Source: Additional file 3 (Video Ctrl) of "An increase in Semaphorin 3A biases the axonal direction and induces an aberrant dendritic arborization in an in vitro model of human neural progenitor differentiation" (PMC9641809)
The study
The authors raise the level of the secreted guidance protein Semaphorin 3A (Sema 3A) in cultured human neural progenitors, or expose the progenitors to medium from human microglia overexpressing it, and examine axons, dendrites, survival and signalling.

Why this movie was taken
It is the untreated control in a set of three. Progenitors in 6-well plates, kept for 48 h in half Neurobasal/B27 and half E8 microglia growth medium, were given medium from non-transfected microglia; the companion movies use medium from microglia transfected with Sema 3A or with GFP. Label-free phase gradient contrast, 20x objective, 37 °C and 5% CO2, single panel, no fluorescent marker. The methods give 24 frames at 5 min intervals, but the video legend says 60 min of exposure, so the exact time span is unsure; no clock is printed. Scale bar 20 µm.

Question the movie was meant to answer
How do the progenitors and their axons behave over time in control microglia medium, as a baseline for the other two media?

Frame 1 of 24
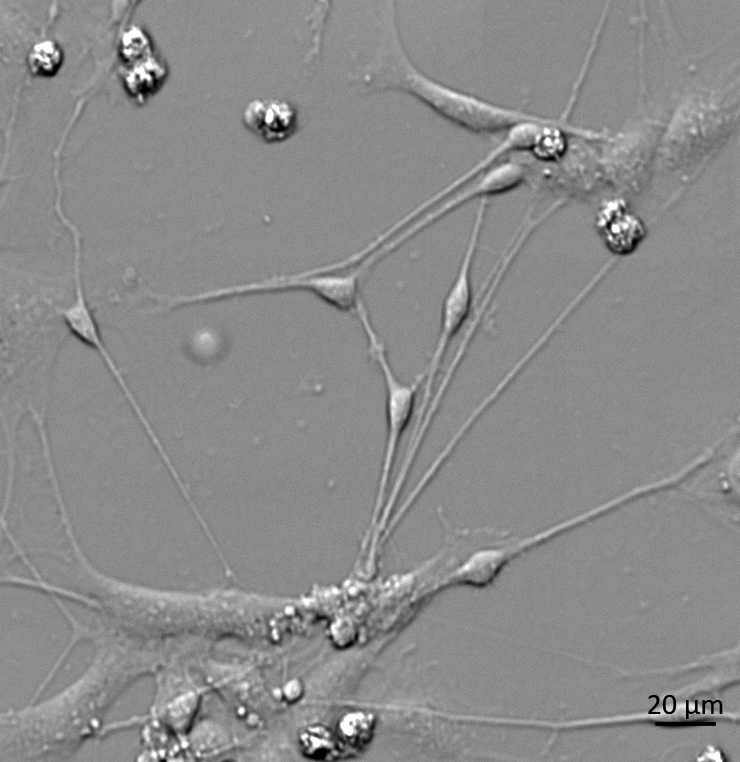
Human neural progenitors are differentiating here into a mixed culture. Small spindle-shaped or triangular cells, with bodies about 10-15 µm long and thin processes, look like young neurons, while the broad, flat, granular cells beneath and between them are probably glia-like or less differentiated progenitors; without a marker, neither identity is certain. Neurites normally elongate by microtubule assembly along the shaft, steered by an actin-rich growth cone that samples adhesion and secreted cues. In other neurons, Sema 3A acts through neuropilin-1/plexin-A receptors to collapse that cone and can also affect migration and polarity. This culture receives medium from non-transfected microglia, so it sets the baseline for growth, retraction and cell movement without added Sema 3A.

At the start the network is well established. Several neurites, some over 100 µm long, run straight and probably under tension between two clusters of flat cells, converging on the lower one, and spindle-shaped cell bodies sit along these tracks, as migrating neuroblasts often do. The triangular central cell sends a process into open substrate, where it frays into a faint, splayed tip, probably a growth cone, near a neighbouring bipolar cell. Rounded, highly refractile bodies are probably dead or dying cells, so some loss preceded filming.

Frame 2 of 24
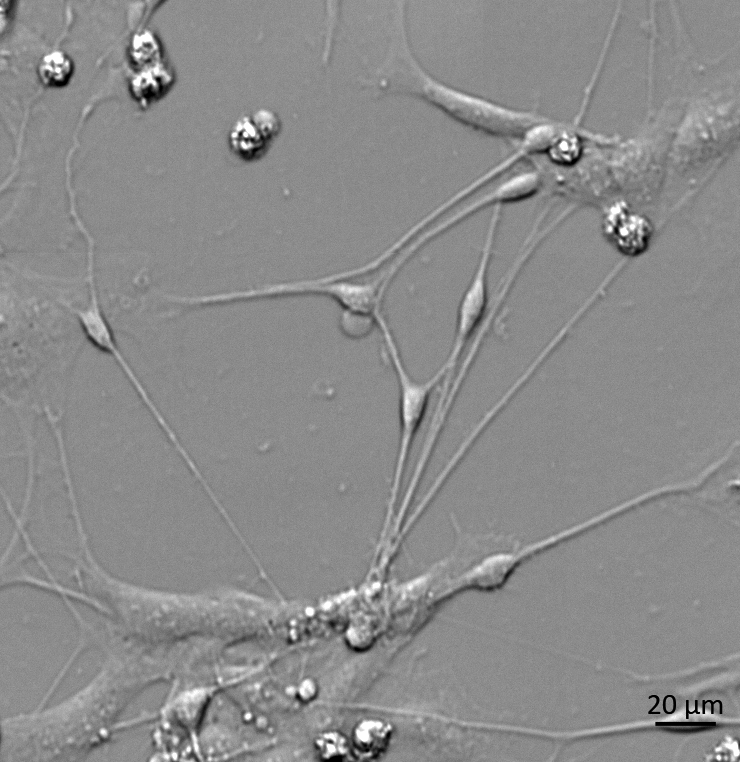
The young neurons are remodelling their contacts while the overall network holds, so neurites here remain dynamic in control medium. The bipolar cell below the central one had a short, beaded side stub; it now reaches the neighbouring tract, consistent with actin-driven protrusion followed by adhesion. The left bipolar cell's long neurite meets the flat cell about 10-15 µm further along its edge, even after allowing for a small shift of the whole field. Its tip probably advanced or slid along that surface.

The two upper neurites have partly separated near the central cell. One now curves past its body into the lower process, so some of the "triangular" cell's arms may be neighbours' neurites running alongside it.

A smooth, roughly 10 µm dome now abuts the central cell. It could be a bleb, but the out-of-focus floating sphere seen earlier has vanished and may have lodged there. The cell's processes show no retraction.

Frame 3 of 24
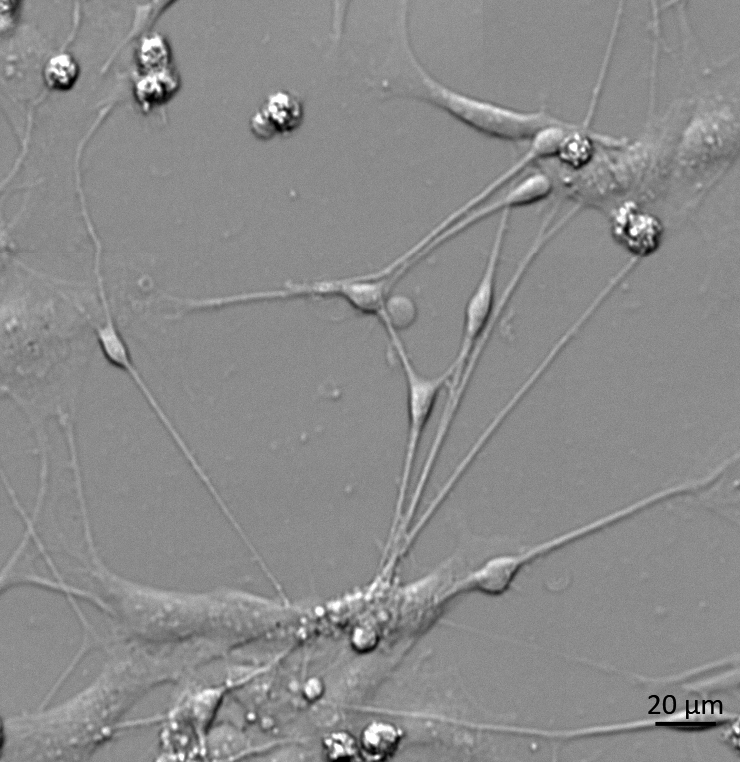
Young neurons are moving through the network while their distal contacts hold. After allowing for field drift, the left bipolar cell's body has moved about 5-6 µm down its long neurite toward the lower flat cells. The neurite's contact there barely shifts, while the trailing process straightens. This fits an anchored leading process with the body following, probably by actomyosin contraction and microtubule-linked nuclear pulling, though passive recoil under tension could do the same.

Beside the central cell, the leftward process has gained a rough, granular thickening with a small free spike. It may be a growth cone crawling along its neighbour, or local membrane ruffling. The two upper neurites lie closer together again, so their separation was reversible. The bipolar cell below keeps its new bridge, which supports real adhesion.

The smooth sphere has moved to the other side of the central cell, so it was probably loose material, as suspected, rather than a bleb.

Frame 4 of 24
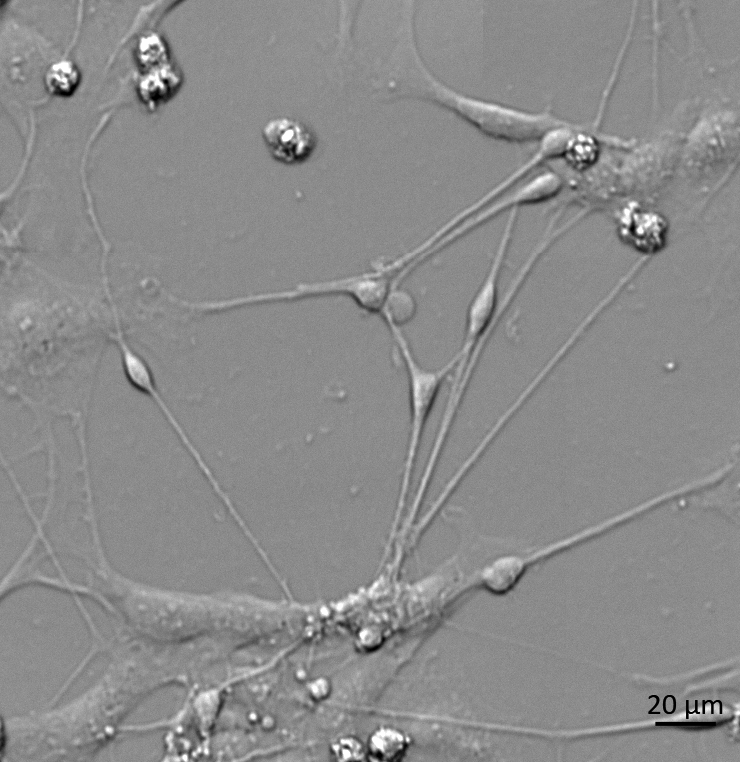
The left young neuron is translocating its cell body in a larger step. After allowing for drift, the soma has moved another 10 µm or so along its leading neurite, against 5-6 µm last interval, while the contact on the lower flat cells stays put. The body changes from blunt-backed to a symmetrical spindle, and a small spur remains on the trailing process near where it sat. This uneven pace resembles the saltatory nucleokinesis of migrating neuroblasts, and the spur suggests a rear adhesion that held and then gave way. Recoil along a taut neurite remains possible, especially with such a large step.

Beside the central cell, the free spike now lies against the leftward process. The granular thickening has left that process, and a similar granular patch now sits on the other side of the soma, at the base of the upper neurites. A neighbour's growth cone may be withdrawing along the central cell, though two separate bouts of membrane ruffling would look the same. The faint distal splay is reduced to a fine curved filament, but the shaft has not retracted. The bipolar cell's bridge also holds, so control medium still permits motility without losing connections.

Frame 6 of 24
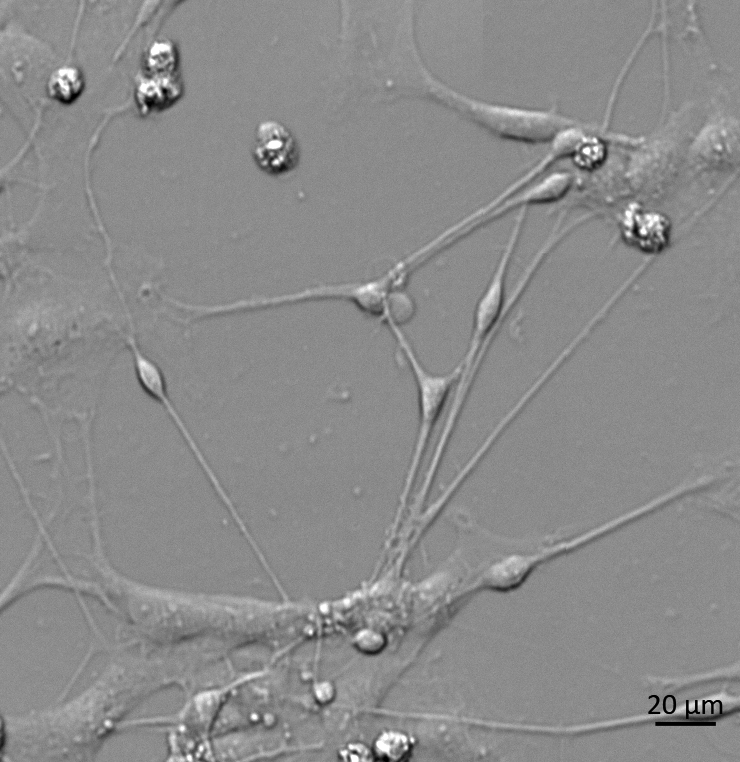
The left young neuron has slowed after its large step, which supports stop-and-go movement. Its body first advanced another 4 µm, then stalled. Behind it, the trailing process has come away from the process it met above, and its end now hooks toward a refractile, probably dead, body. A swelling on this process moved toward the soma, then partly back, so slack is probably being pulled in as an attachment gives way.

The central cell's leftward tip has splayed again into fine branches, which fits a growth cone re-extending without collapse. Behind its soma the neurites have rearranged: the lower of the two upper neurites, which had curved past the soma toward the bipolar cell, has swung up against its neighbour. The two now run side by side, as zippering would produce once a contact gave way. The granular membrane sits where they meet, while the leftward shaft is slimmer, so it may still be a neighbour's growth cone withdrawing.

A larger spindle-shaped cell beside the upper cluster draws in its rear by about 6 µm. The lower right soma has stretched into a spindle, and the far end of its neurite has thinned to faint strands, suggesting partial local withdrawal even in control medium.

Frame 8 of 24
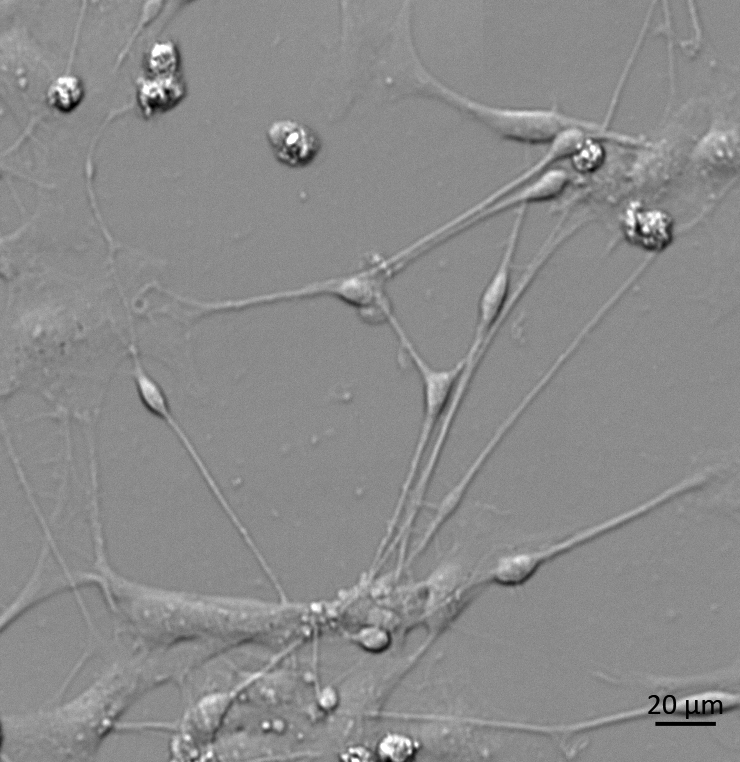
The central young neuron now moves its own body. After drift correction, its soma advances about 6 µm into the leftward process and elongates, while that process's tip spreads into longer branches, one now meeting a small ring beside the left neuron's trailing process. A spread growth cone with the soma following suggests forward traction, though no force is measured. The granular membrane stays on the upper neurites as the soma leaves, which favours its belonging to a neighbour, as suspected.

The left neuron resumes its advance by about 6 µm, more slowly in the second half. The swelling on its trailing process travels roughly 10 µm somaward, consistent with cytoplasm being drawn in. A spindle-shaped soma on the tract beside the bipolar cell moves the opposite way, about 4 µm toward the upper cluster.

Near the lower cluster, a spindle-shaped swelling has emerged and moves up the long diagonal neurite, perhaps a growth cone or actin-rich wave tracking along it. A thin side filament below the long neurite at the lower right now ends in a curled, frayed tip, and a nearby process extends a fine filament. Control medium thus supports new protrusions alongside migration.

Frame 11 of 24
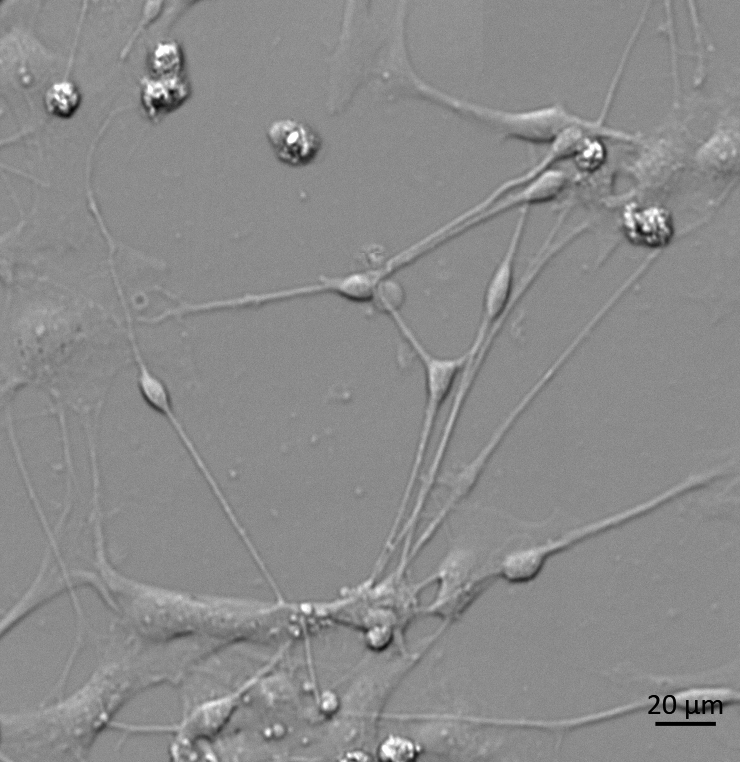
Growth and withdrawal now run side by side. The left young neuron's soma has stalled: it slipped back about 3 µm and then recovered most of it, as a body held by tensed neurites might. The swelling on its trailing process still moves about 12 µm somaward, so cytoplasm is probably being drawn in without the nucleus advancing. The central neuron also holds nearly still, but its leftward shaft has thickened farther out and its tip now reaches, or nearly reaches, the left neuron's process, which fits growth-cone consolidation.

The bipolar cell below has shifted steadily, about 4 µm toward the upper cluster, and its bridge has become a smooth arm; bridge and upper process could both be pulling. The tract soma beside it moves 2-3 µm the same way. The upper neurites have closed up further near the central cell while one bows near its own soma, suggesting adhesive zippering plus slack. The swelling on the diagonal neurite climbs another 11 µm or so.

The lower right neurite's end has filled out again, so its thinning was reversible. The side filament on the long neurite below has lost its frayed tip but persists, and the neurite is kinked toward it, so it probably pulls sideways. Gaps have opened in flat cells of both clusters, probably by local lamella retraction. The granular patch beside the central cell spread a thin, rounded veil and then compacted, which keeps the growth-cone reading open.

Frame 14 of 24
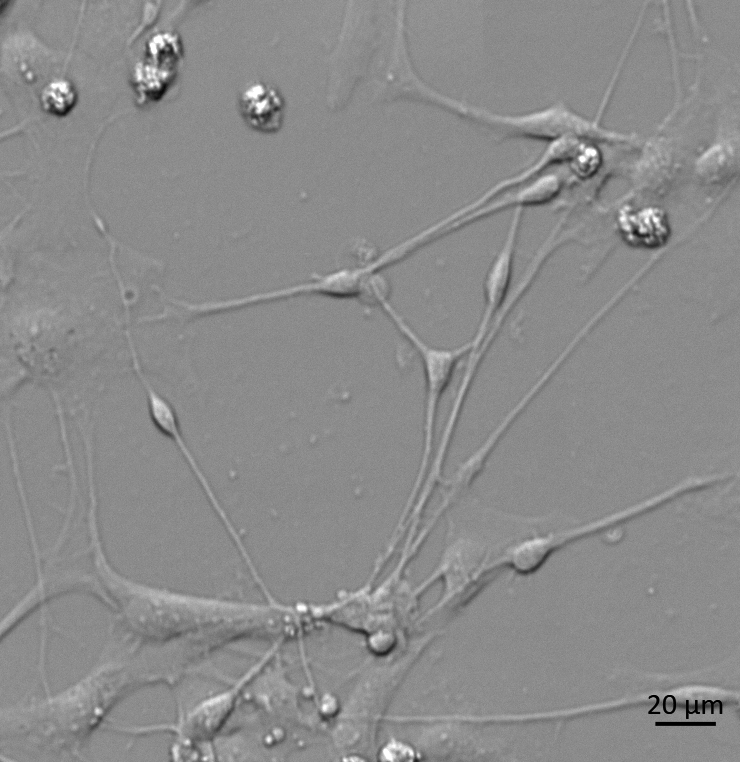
The left and central young neurons have resumed translocating their cell bodies after the pause. The left soma advances about 8 µm along its leading neurite over several steps, shortening it, while the neurite's contact slides only about 3 µm along the flat cell. The swelling behind follows by roughly 7 µm and the trailing process becomes kinked, as if being reeled in unevenly. The central soma moves about 5 µm outward, mostly late in the interval, while its growth cone stays branched and its branch point slips back about 2 µm. Shortening from both ends suggests actomyosin tension in the shaft rather than collapse.

The granular patch shifts with this cell and again spreads a thin, rounded veil, but the bipolar cell's upper process also reaches this spot, so its owner is unsettled.

The bipolar cell has moved about 3 µm toward its neighbours above, and its bridge has thinned without breaking. Its lower neurite now bows against the adjoining tract, suggesting zippering. The tract soma moves another 4 µm toward the upper cluster, and the lower right soma shifts about 4 µm away from its own cluster, so migration in control medium has no single direction. The kinked neurite at the lower right straightens as its side filament shortens, consistent with a sideways pull being released.

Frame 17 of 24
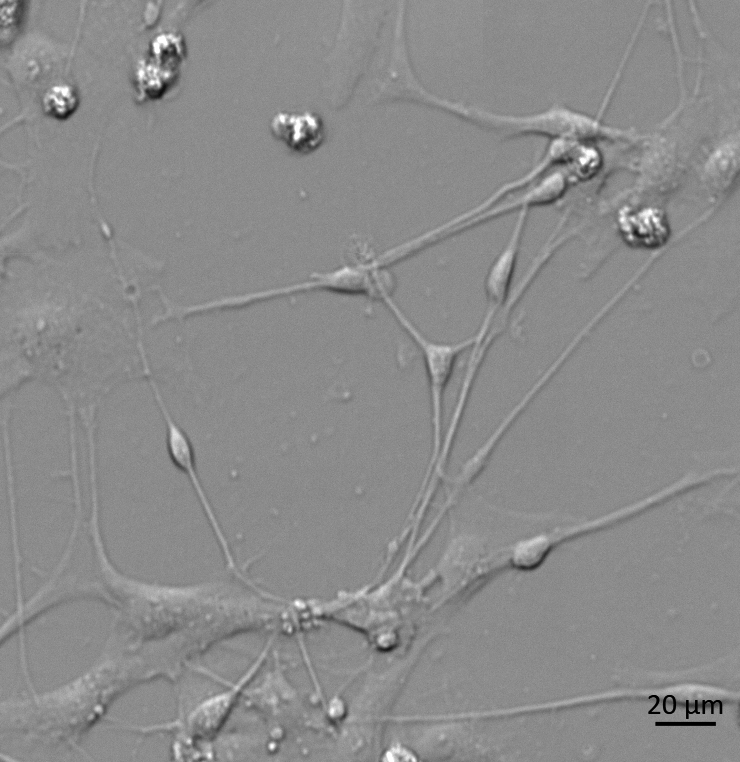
The left young neuron keeps migrating, and its neurites now behave differently from before. Its soma advances about 12 µm in fairly steady steps, while the swelling behind advances only about 2 µm. The stretch between them lengthens by roughly 10 µm and its kinks straighten, so the soma is now drawing out a process held farther back. The "reeling in" described earlier does not explain this interval. The hooked far end does withdraw. Ahead, the leading neurite bends sharply toward the flat cell's upper edge, with fine filaments at the bend. It is probably zippering onto that surface, making passive recoil along one straight, taut shaft less likely.

The central soma holds still. Its growth cone's lower branch shortens by about 4 µm and seems to lose contact with the left neuron's process, while the upper branch persists: partial withdrawal, not collapse. The bipolar cell's lower neurite now meets the adjoining tract, supporting zippering. The lower right soma has stalled.

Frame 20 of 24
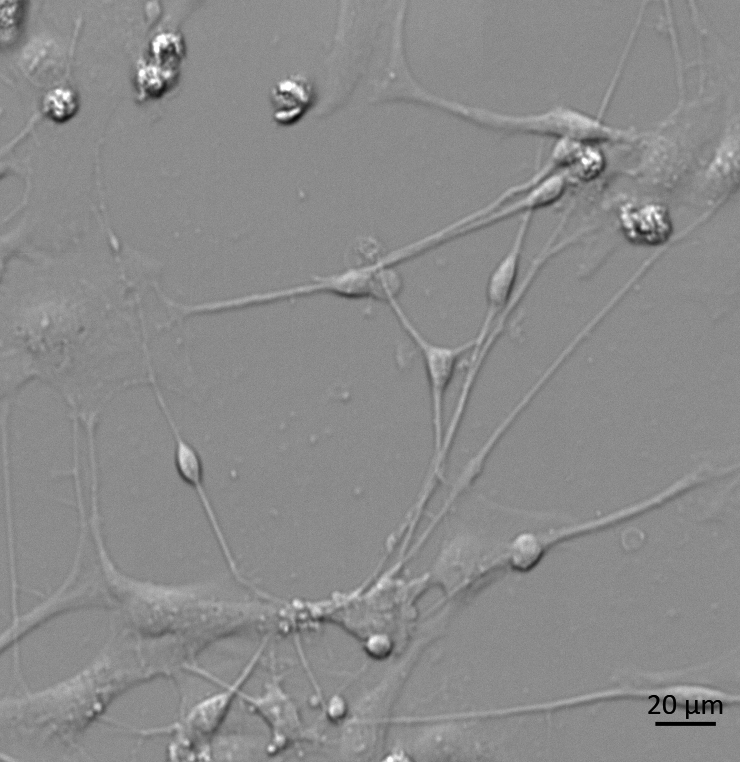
The left young neuron is still migrating, and its rear has started to follow again. The soma advances about 6 µm in fairly even steps and the swelling behind keeps pace, so the process between them no longer lengthens. The rear hold inferred last time has probably given way, perhaps under tension from the advancing body. Ahead, the neurite's bend slides about 3 µm along the flat cell, in keeping with further zippering.

The central neuron's growth cone loses its lower branch, which breaks into faint beads, while its upper branch and shaft persist; the soma slips back about 2 µm. This is selective pruning, not collapse. The granular patch alternates between a compact mass and a faint veil, and the bipolar cell's upper neurite seems to run past the central soma to it. It may therefore be that cell's growth cone, rather than part of the central neuron.

The lower right soma rounds up by drawing in its tapered front but stays in place, and a small cell at the lower cluster also rounds; weaker adhesion is possible, but death is not shown. The swelling on the diagonal neurite has stalled.

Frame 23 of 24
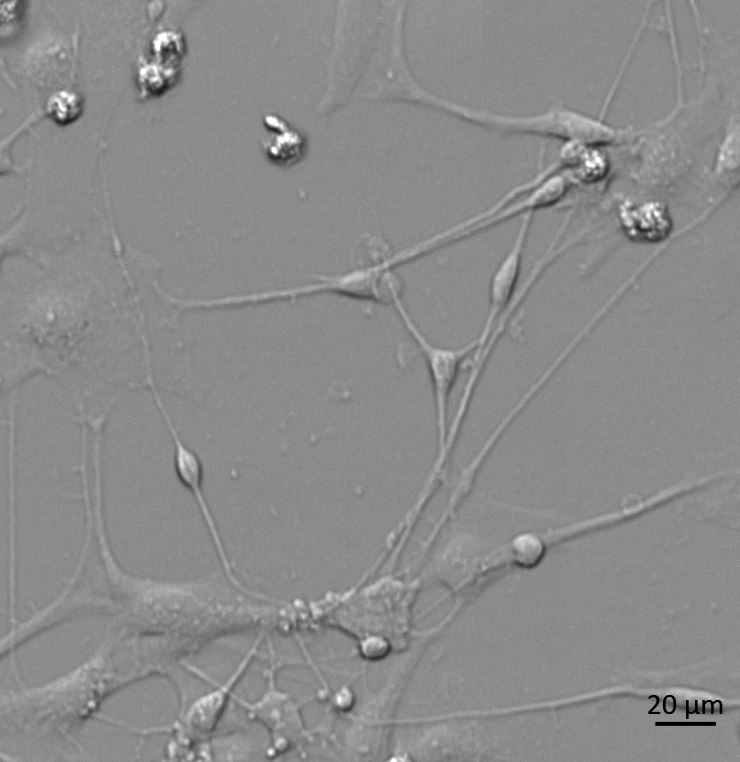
The young neurons' cell bodies have largely paused while their contacts keep remodelling. The left soma and its rear swelling each advance only about 1-1.5 µm, another rest in its stop-and-go migration. The central soma slips back about 2 µm, yet its shaft extends some 4 µm into the surviving upper branch, which fits consolidation of the growth cone after pruning: one branch probably gains microtubules as the other is lost. The two upper neurites now adhere along more of their length, supporting zippering.

The bipolar cell's upper neurite runs more clearly past the central soma into the granular patch, which spreads again as a veil with a fine filament. This strengthens the growth-cone reading, though without a marker it is not settled.

In the lower cluster, a flat cell withdraws its ragged margin, leaving thin strands across a widened gap, probably by actomyosin contraction as adhesions release. The diagonal neurite's swelling slips back about 3 µm toward it. The lower right soma stays rounded but attached.

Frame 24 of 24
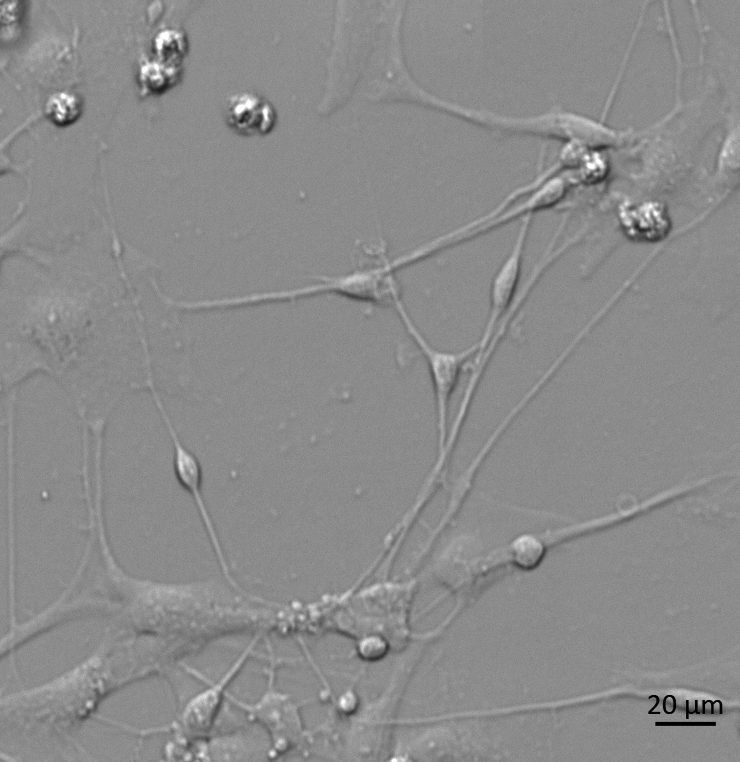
The neurons' cell bodies stay paused, and the main change is in the probable growth cone of the bipolar cell beside the central neuron. Its broad veil has withdrawn within one interval to a small granular patch, leaving a fine filament pointing into open substrate, probably a filopodium or retraction fibre. The upper neurite still runs past the central soma to this patch, so the lamella has gone but the shaft has not retracted. Having spread and compacted before, it is probably cycling its actin rather than collapsing lastingly.

The left soma barely moves and the central neuron's remaining distal branch persists. The diagonal neurite's swelling slips back about 3 µm more, while the flat cell's ragged margin below looks smoother. One refractile body has moved and rotated, so it is loose, probably dead material.

As a baseline, this control field shows intermittent migration, reversible growth-cone changes, pruning and zippering, but the long neurites are largely maintained.

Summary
Small neuron-like progenitors share a tension-bearing network with flat, probably glial or immature cells. Times assume 5 min per frame (115 min total); they roughly halve if the film spans 60 min.

The left neuron's soma travelled about 50 µm along its leading neurite. It stepped fast by 15 min, slowed and stalled near 25-50 min with one brief backward slip, advanced steadily to about 95 min, then rested. Uneven steps and a temporary rear hold (65-80 min) suggest actomyosin pulling against adhesions, though tension in the neurite probably contributes.

The central neuron's soma advanced about 11 µm between 25 and 65 min, then slipped back about 5 µm. Its growth cone branched by 35 min, reached or nearly reached the left neuron's process by 50 min, then lost its lower branch by 95 min while the shaft persisted. The bipolar cell below moved about 15 µm toward the upper cluster by 80 min; its side bridge, formed by 5 min, endured. A soma on the adjoining tract moved about 10 µm the same way (25-65 min), and a larger spindle-shaped cell moved its body roughly 30 µm into the upper cluster. Neurites zippered together, the upper pair from about 20 min and the bipolar cell's lower neurite by 80 min. Flat cells opened and closed gaps. The long neurites mostly remained.

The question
In control microglia medium, the neuron-like cells stay attached, migrate intermittently in several directions and keep most long processes while their tips extend, branch and withdraw. Frames 1, 4, 11, 17 and 24 show the left soma's advance; frames 8-24 show growth-cone branching and pruning; frames 1 and 24 show network persistence. Some withdrawal occurs without added Sema 3A, including the left neuron's trailing end, so isolated retractions in the companion movies would not by themselves indicate a Sema 3A effect.

The movie answers partly. It is one field with uncertain timing and no marker separating axons from dendrites or progenitors from neurons. It cannot test a Sema 3A effect alone, nor exclude Sema 3A normally secreted by microglia.

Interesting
1. The left soma translocates as its leading neurite's free stretch shortens and its bend zippers along a flat cell (frames 4-24). This could be neuroblast-like nucleokinesis, in which leading-process tension helps pull the soma (reviewed in PMC7490296). Movement is certain; the mechanism is moderately likely. Test with nuclear, centrosome and doublecortin labels, blebbistatin, and laser cutting ahead of or behind the soma.

2. The two upper neurites close together (from frame 5) and the bipolar cell's lower neurite joins the adjoining tract (frames 14-17). In mouse olfactory axons, adhesion competes with tension to zipper shafts together (PMC5478281); the same here would let neurites change position without growing. I am fairly confident of the joining, less of the cause. Test with NCAM or L1 blocking antibodies and sparse membrane labelling.

3. A swelling climbs the diagonal neurite, stalls, then slips back (frames 8-24). It could be an actin wave carrying material, or another cell's growth cone crawling along the neurite. My confidence in either is low. Test with sparse LifeAct and membrane reporters, plus tubulin imaging.

